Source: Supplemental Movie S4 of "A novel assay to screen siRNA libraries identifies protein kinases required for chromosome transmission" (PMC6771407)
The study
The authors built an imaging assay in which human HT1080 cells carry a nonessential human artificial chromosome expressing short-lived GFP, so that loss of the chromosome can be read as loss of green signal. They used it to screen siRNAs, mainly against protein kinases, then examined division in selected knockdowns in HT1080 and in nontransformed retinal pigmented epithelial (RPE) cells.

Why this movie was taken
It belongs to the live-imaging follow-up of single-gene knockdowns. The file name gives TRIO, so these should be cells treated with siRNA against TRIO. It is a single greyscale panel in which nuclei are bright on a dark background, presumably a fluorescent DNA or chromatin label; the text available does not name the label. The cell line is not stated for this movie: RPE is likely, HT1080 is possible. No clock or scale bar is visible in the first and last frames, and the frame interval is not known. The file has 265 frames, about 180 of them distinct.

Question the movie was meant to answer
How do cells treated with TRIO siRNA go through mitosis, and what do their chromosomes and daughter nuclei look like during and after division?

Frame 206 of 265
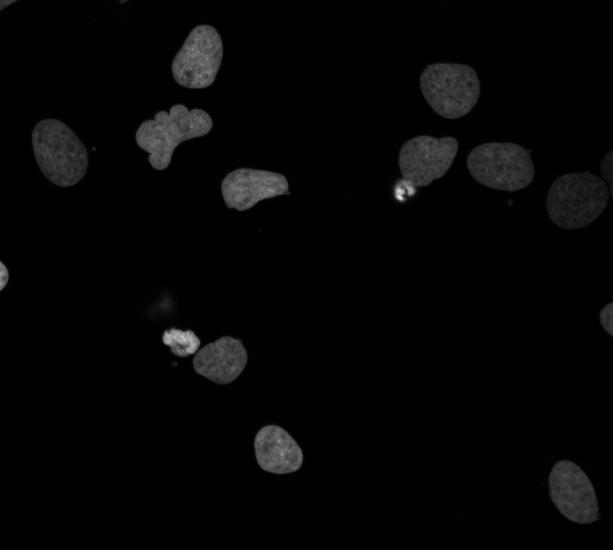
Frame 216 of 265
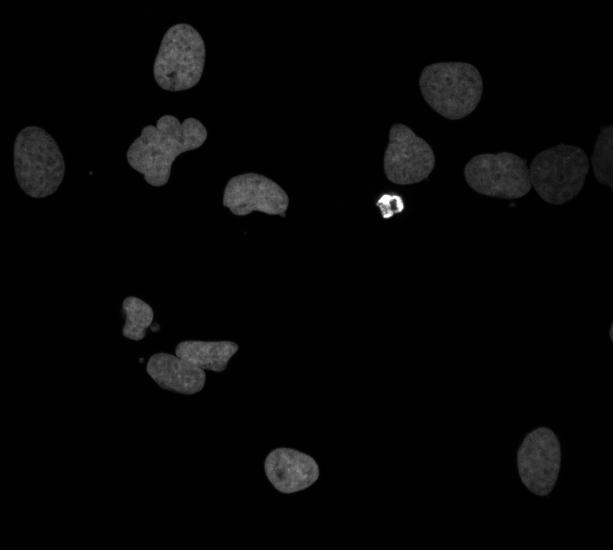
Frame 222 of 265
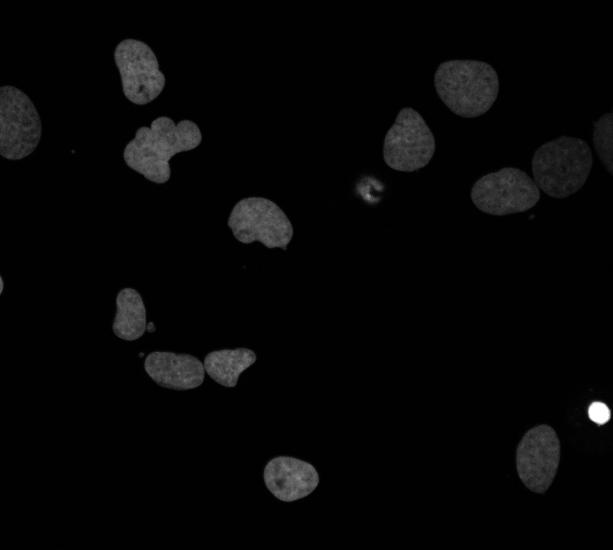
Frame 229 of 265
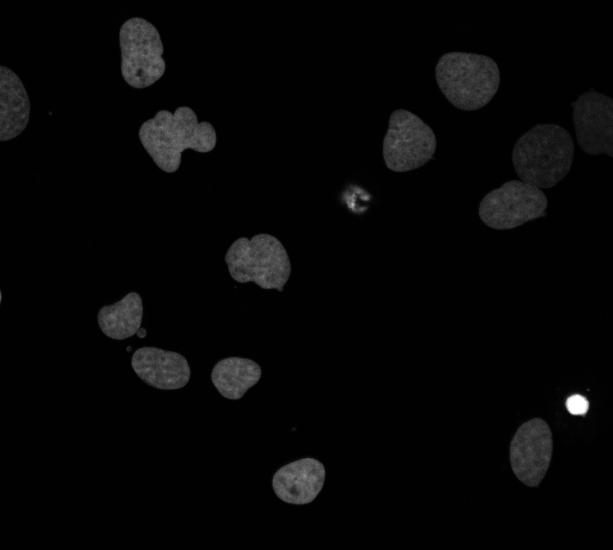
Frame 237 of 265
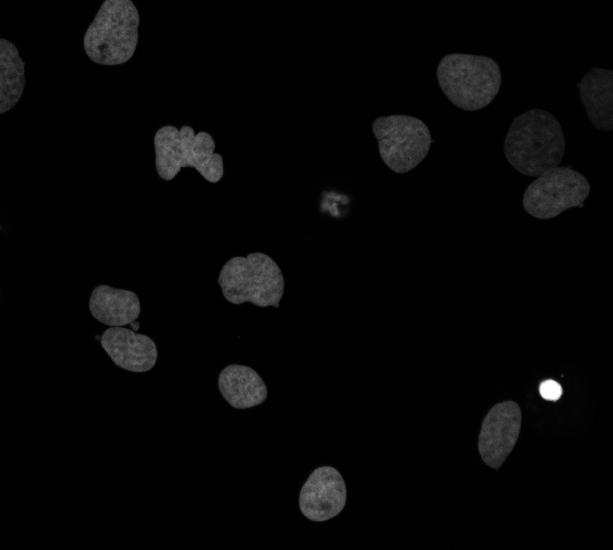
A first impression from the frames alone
A chromosome lags after an apparently clean metaphase and probably becomes a lasting micronucleus. Seen: the plate held with no obvious off-plate chromosome (191-198). A clump lay between the sister sets at 202-203, then was lost from view. From 214 a small round body sits beside the hollowed daughter, facing its sister, and stays outside both nuclei to 245. Known: merotelic attachments can satisfy the checkpoint and produce laggards that form micronuclei. Inference: the clump and the round body are the same chromatin. The link is incomplete, because the clump was last seen joined to the other set. This is the closest the movie comes to showing a micronucleus being born, and it matches the chromosome loss the assay was built to find.

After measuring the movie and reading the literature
A straggling chromosome may become an extra mini-nucleus
In one of five divisions followed in a TRIO siRNA movie, chromosome material is left between the separating sets and a small round body later stays beside one daughter; they may well be the same material, as the authors already state for this treatment, but five unseen frames leave the link unproven.

First, the limit: the claim needs a continuous track from laggard to body, and this movie does not give one. The attempt failed at 204-208. The account below concerns one division of the five followed.

The chromosomes form a compact plate (190-201), with one thread out at 200, and part between frames 201 and 202. A clump lies between the sets at 202 and touches the lower set at 203. It is a distinct object, carrying at most 6.8% of the lower set's signal. At 204 the upper set leaves focus and the clump is no longer seen.

A blurred spot is visible at 209-212, 7.0 against a background of 1.0 at 210, and at that time slightly nearer the lower daughter. It is not seen at 213. From 214 a sharp body about 10 px wide lies beside the upper daughter and stays outside it through 262. It looks like a micronucleus; no envelope label shows that it is one.

Common origin is the simplest reading, at about 60%. No such body lay beside the mother at 152-186 in the imaged plane, and its signal, 2.3-2.8% of nucleus plus body, is about a chromosome's share. Against this, the clump last touched the other set, on the other side of the gap, and had over twice the body's share. Small specks are common in the movie. Part of the clump may have rejoined a nucleus, or the body may come from a second, unseen laggard. Merotely and any role of TRIO are untested.

In other movies a laggard followed by a separate body was seen once in IRAK1 (about 7 divisions) and once in PINK1 (about 6, bodies followed only to 166). Four other divisions, one in PINK1 and three in STK38, left chromatin between the sets with no lasting body seen. TAOK1 gave 0 of 5 and the control 0 of 4. One of five against none of four does not separate TRIO from control.

The paper already says it: live imaging of PINK1, IRAK1, TRIO and STK38 showed laggards leading to micronuclei. It plots more micronuclei after TRIO knockdown in RPE cells, though not in HT1080, and shows abnormal TRIO anaphases. The route was filmed earlier in HeLa cells, 212 births, 63% from lagging chromatids. What remains is a closer, less certain account of one example of the authors' own claim.

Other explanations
1. The clump rejoined a daughter nucleus and the body came from a second laggard or fragment out of plane: about 27%. For: side switch, signal mismatch, blind frames, and 4 of 6 divisions in other movies with chromatin left between the sets showed no lasting body. Against: needs a second unseen error.
2. The body existed before anaphase out of plane, or is debris or from another cell: about 10%. For: one plane; the neighbour has its own small body, and specks or small bodies are seen near other divisions. Against: none beside the mother at 152-186; the body then follows one daughter with near-constant size.
3. A lobe or bleb pinched off after telophase: about 3%. For: irregular, hollowed daughter; the spot is lost at 213 and touches the nucleus at 214. Against: the spot at 210 is separate from the nucleus.
4. Noise or compression: excluded for the body at 214-262 (mean about 35 against near-zero background).

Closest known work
Nearest: PMC6771407 (source, opened): same gene, same movie, same claim that laggards lead to micronuclei. Left as new: only the frame-by-frame account of one cell and its blind frames; no new biology.
PMC2851613 (opened in passages): HeLa H2B-GFP under hydroxyurea; 212 micronucleus births after mitosis, 63% from lagging chromatids, 37% from bridges. Same event, different cause, far more events.
PMC9300461 (opened in passages): RPE1 segregation errors and micronucleus content after MPS1 inhibition. Different trigger.
PMC6505630, PMC6051344 (abstracts in search only): later fate of micronuclei. PMC5966435, PMC2408436 (abstracts only): merotelic attachments and laggards, not TRIO.

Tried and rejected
A body beside the mother before division: none in plane. The neighbour's dot as the body: it is separate and older. Tracking the clump through 204-208 by Laplacian peaks: failed; only the blurred upper set, its lobe and the old dot appear, and the lobe, which could hold the clump, becomes part of the nucleus. The same finder missed the body at 209, 212, 213 and 218, though it is visible by eye at 209 and 212. Watershed failed at 217-220, 240 and 253 and merged two nuclei at 245; unused. The division finders missed divisions and gave false hits, so no rates. Dropped: my earlier wording that the body sits beside the upper daughter from 209 (at 210 it was nearer the lower). The reader's claim that this is the closest the movie comes to a micronucleus birth is not accepted: the bridge at 127-132 also leaves a small body at 150, itself hard to resolve from the daughter's edge at 133-145.

